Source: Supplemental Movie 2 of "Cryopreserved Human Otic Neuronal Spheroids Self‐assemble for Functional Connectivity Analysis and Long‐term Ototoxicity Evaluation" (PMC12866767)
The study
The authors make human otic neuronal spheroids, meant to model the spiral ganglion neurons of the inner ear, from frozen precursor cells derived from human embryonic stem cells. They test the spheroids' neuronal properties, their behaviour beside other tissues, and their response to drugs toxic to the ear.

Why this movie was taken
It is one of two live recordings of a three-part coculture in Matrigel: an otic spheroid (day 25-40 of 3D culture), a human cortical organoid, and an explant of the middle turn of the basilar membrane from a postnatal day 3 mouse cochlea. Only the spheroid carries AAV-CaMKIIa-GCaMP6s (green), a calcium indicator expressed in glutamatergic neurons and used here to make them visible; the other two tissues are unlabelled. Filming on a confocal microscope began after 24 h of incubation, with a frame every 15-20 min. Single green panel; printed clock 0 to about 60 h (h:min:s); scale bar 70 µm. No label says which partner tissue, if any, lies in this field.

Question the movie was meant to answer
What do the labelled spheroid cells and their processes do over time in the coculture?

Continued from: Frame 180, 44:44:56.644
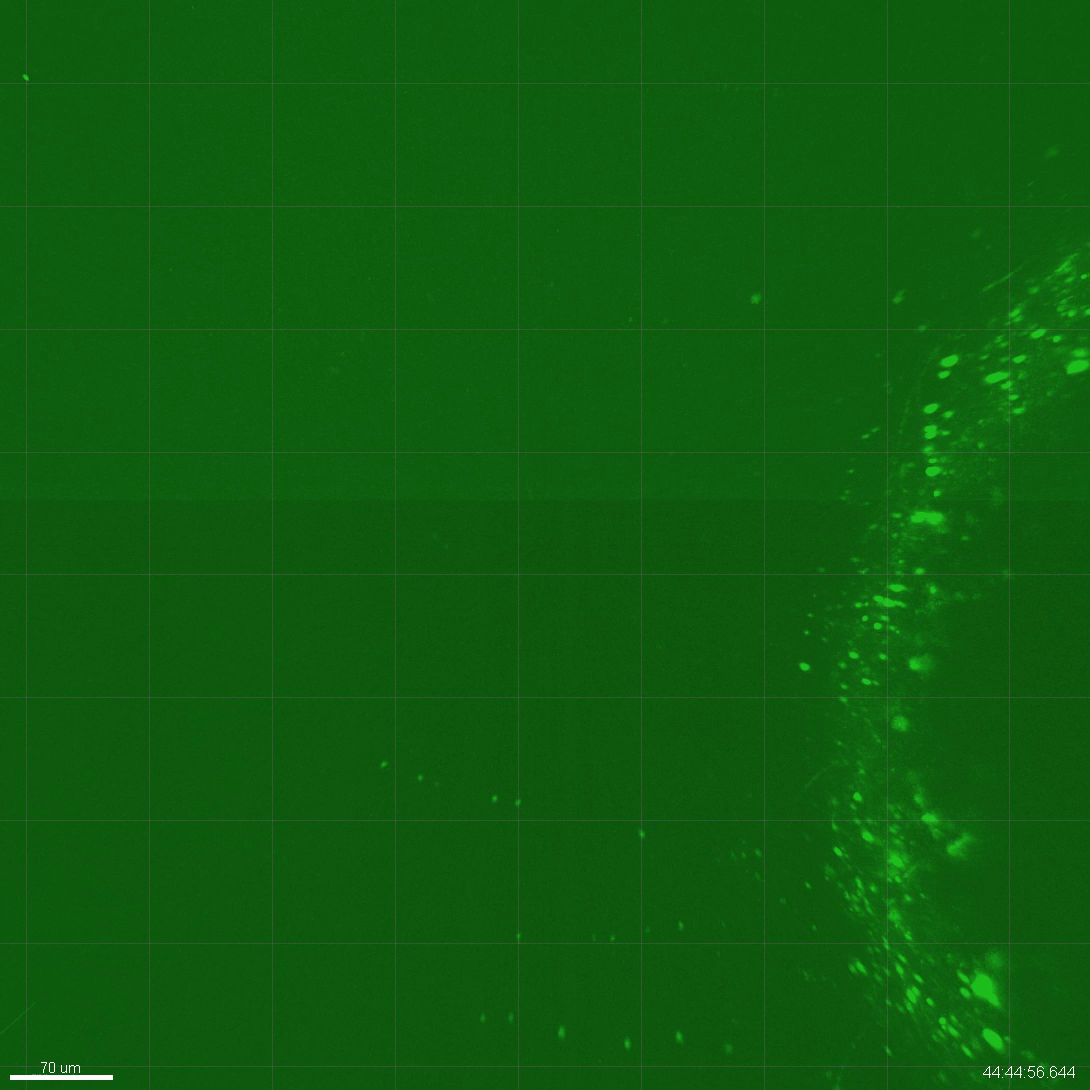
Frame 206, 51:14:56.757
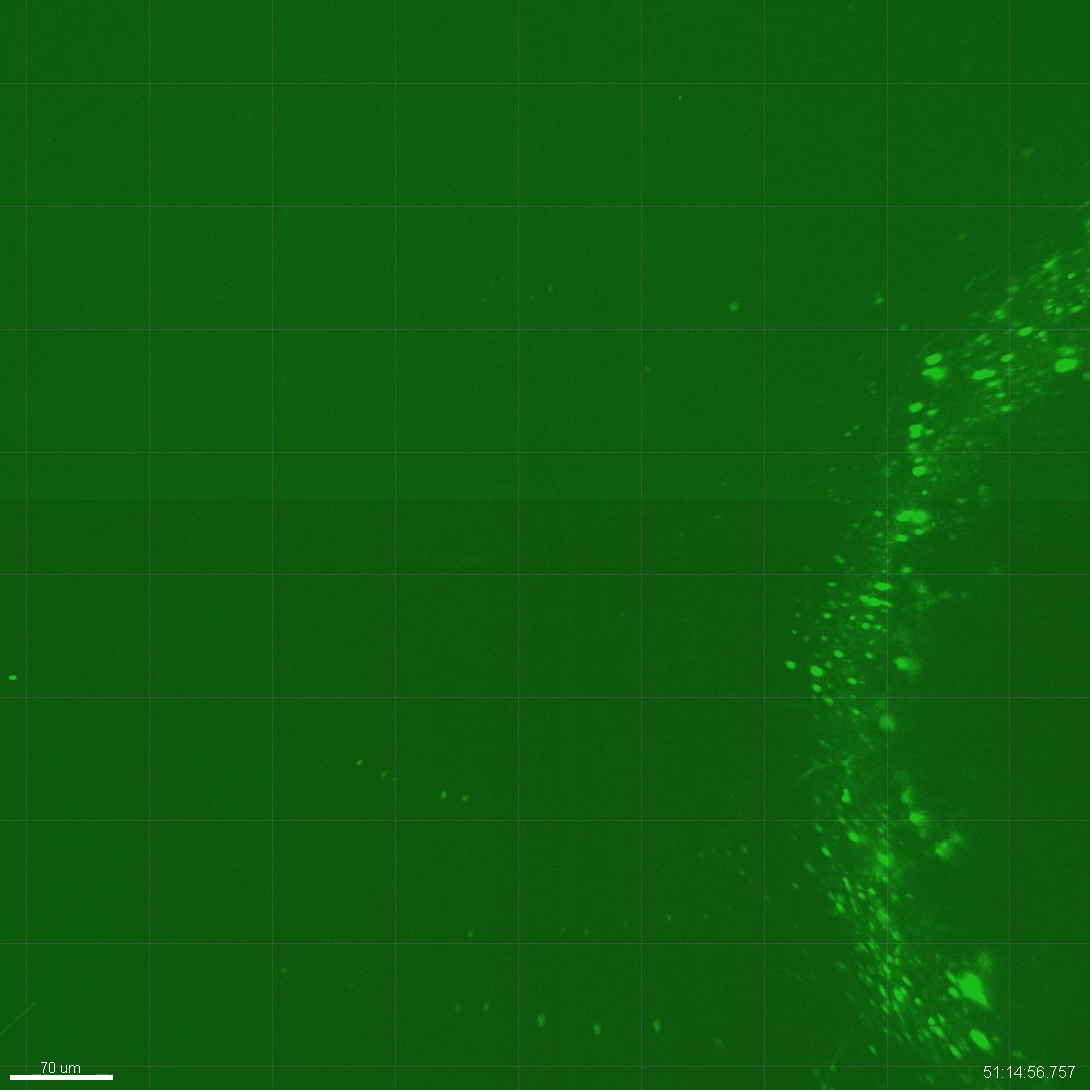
Another process in the spheroid's rim probably beads while the outgrowth below its midline keeps shifting through the gel. At 47.25 h a strand roughly 95 µm long in the middle rim brightens within one frame interval; by about 49 h only a few bright ovals at its lower end remain. A calcium surge followed by beading explains this sequence better than one cell body switching on. Nearby, a curved, neurite-like strand also becomes clearer; calcium, expression or focus could account for it.

In the uppermost row, the leading GCaMP6s-positive spot slows to about 17 µm in 6.5 h, while those behind it cover 25-37 µm and close the gap. The row's innermost spot hardly moves and fades by about 47.5 h. The outer part of this neurite therefore keeps shortening toward its far end, although beads moving along a shared fibre remain possible.

The middle row still stretches, from about 10 µm near the rim to 32 µm at its far end. The lowest row now moves mostly 13-21 µm, against 8-11 µm for the rim. Farther out below the midline, a faint elongated structure appears at about 49.5 h and advances at roughly 15-20 µm/h, so active outgrowth probably continues.

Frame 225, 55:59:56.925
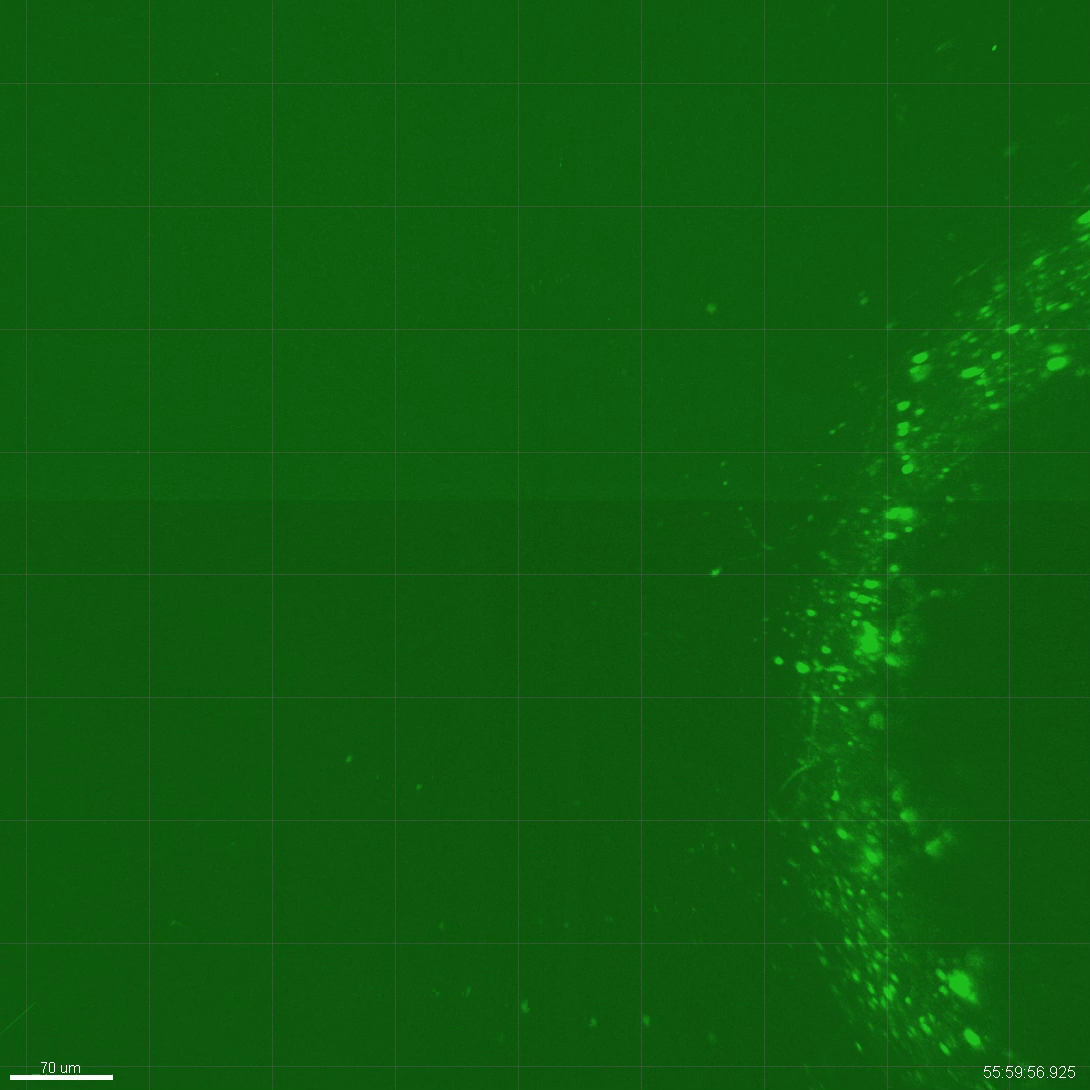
The spheroid's middle rim shows an abrupt surge in GCaMP6s signal. Between 54.5 and 54.75 h a patch roughly 20 µm across becomes intensely bright, a smaller neighbour brightens beside it, and both stay bright to 56 h. A sustained calcium rise in a few adjoining neurons would suit this; the patch's size and irregular outline also allow a swollen, stressed cell. In brain slices, neurons that stay filled with bright GCaMP accompany cell death [PMC11232372].

Other processes light up within the next hour or so. In the gel just beyond, a bright body appears at 55.5 h, and by 56 h a row of beads and a faint thread converge from it toward the rim as a fork. They become visible almost at once along their length, so existing processes have brightened; they did not grow there in half an hour. Strands in the rim also stand out by 56 h.

Farther out, one faint structure below the midline runs about 70 µm outward by 54.5 h, near 20 µm/h, then slows sharply. This burst and pause suits a growth cone or a slender migrating cell. The uppermost row's leading spot gains only 7 µm, no more than the rim's 7-10 µm, so it has probably stalled, while the spots behind it keep closing in.

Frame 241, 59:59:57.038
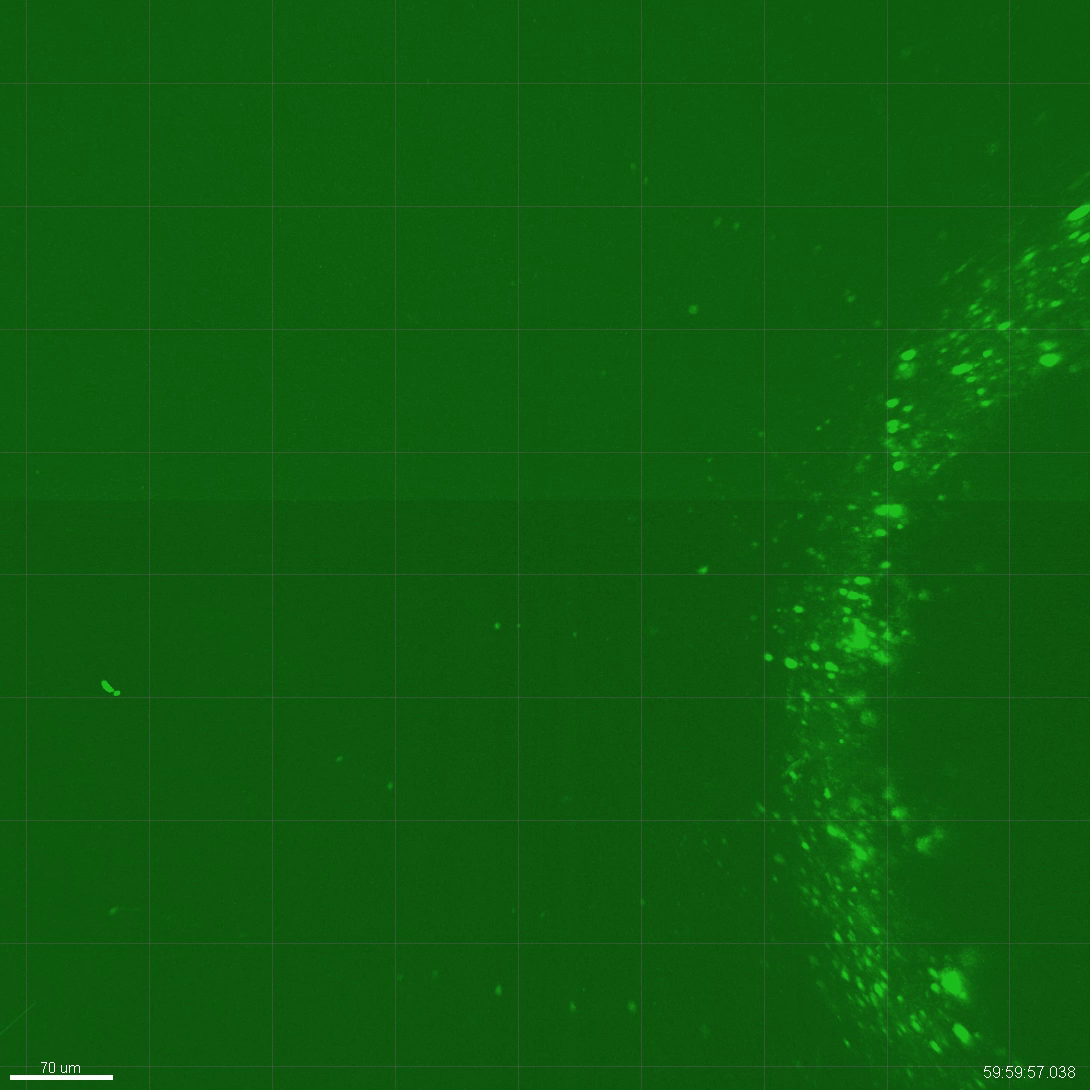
The spheroid loses reach along one process while others bead or stretch, and its rim cells hold formation. Beyond the middle rim, a row of GCaMP6s-positive spots becomes visible from about 56.75 h and draws back toward the spheroid in steps: its outermost spot returns almost 80 µm by 60 h, a middle one about 30 µm, and the inner ones hardly move. A neurite that let go at its far end and shortened toward its attached base would do this. Beyond the upper margin, another row lights up between 57.75 and 58.25 h along more than 130 µm; its spots then creep only slightly outward, so this is probably another beading process, not new growth.

In the lowest row, spots advance by steadily increasing amounts, from about 14 µm nearest the rim to 27 µm farthest out, against 6-7 µm for the rim, so its process is stretched. Farther out, a faint structure trailing a short thread moves about 40 µm, as a growth cone or slender migrating cell would. The uppermost row's leader remains stalled as its follower closes in.

The middle-rim patch stays bright but blurs, so lasting stress or a focus shift fits better than brief activity. The thread beyond it fades while its bright body and beads remain. A bright, elongated body lies far out only in the final frame, so its origin is unknown. No target preference is demonstrated.

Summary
The spheroid models spiral ganglion neurons, which must send processes through matrix to distant partners. Growth cones probably grip the Matrigel's laminin and pull outward while the shaft lengthens behind them. GCaMP6s shows the labelled glutamatergic-type cells, but its brightness mixes expression, calcium and focus.

Rim cells mostly keep formation and shift outward together, at about 0.8-1 µm/h at first and about 1.7 µm/h by the end. Gel spots do not share this shift in the first 30 h, so slow spreading fits better than whole-field drift. Faint tips advance through the gel from the first frames. One, later trailing a thread, travels some 225 µm between 15 and 37.5 h, bursts to 20 µm/h around 24-26 h, then stalls. Others run at 7-25 µm/h, as late as 60 h. Meanwhile processes repeatedly brighten along their length and turn into bead rows: in the gel at 9 h, in the rim at 21.5, 33 and 47.25 h, in three gel rows at 32-37 h, and in more at 55-58 h. Calcium overload with beading and fragmentation is the likeliest cause, though no death marker proves it. A middle-rim patch surges at 54.75 h and stays bright.

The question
The movie answers the question partly. Most labelled cells stay within the spheroid's rim, while slender processes travel hundreds of micrometres into the gel in bursts and pauses. The best evidence for a growing neurite is the tip with its lengthening thread (about 11-34 h; notes at 15:00, 22:30 and 30:00). The bead rows (15:00, 37:30, 60:00) trace further neurites, many of which seem to bead, stretch or retract. In the companion recording, a similar row forms from a thread that reaches the rim. In this field no unbroken shaft is seen from rim to tip, so migrating cells remain possible for some structures. The roughly radial fan could arise without guidance. Partner tissues are unlabelled and only one side of the spheroid is seen, so attraction to cochlea or cortex, contact and synapse formation cannot be judged.

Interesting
1. Whole processes brighten within 15-30 min, then become lasting beads. In injured axons, intra-axonal calcium rises just before fragmentation (PMC8973397), and swellings form before axons disintegrate (PMC7508847). Light damage, loss of trophic support or natural pruning could start it here. I am fairly confident of the beading, less of calcium or death as its cause. A calcium-independent reference, a death dye and a dimmer, less frequent recording would test this.

2. Bead rows move differently. The uppermost row shortens toward its far end after a 15 µm jump at 39 h, the row at 57-60 h shortens toward the spheroid, and the other two lower rows stretch. Released tension in broken neurites and traction by the spreading spheroid or the gel could explain this; mobile varicosities or oblique processes crossing focal planes are alternatives. Membrane label, gel-embedded beads and finely spaced focal planes would separate them.

3. The middle-rim surge lasts at least 5 h, far longer than ordinary firing. It could mean calcium overload in stressed neurons, but blurring leaves focus possible; confidence is low. The outer edge of the labelled rim advances about 70-90 µm over 60 h, against 56-75 µm for trackable bodies, so any broadening is slight and uncertain.

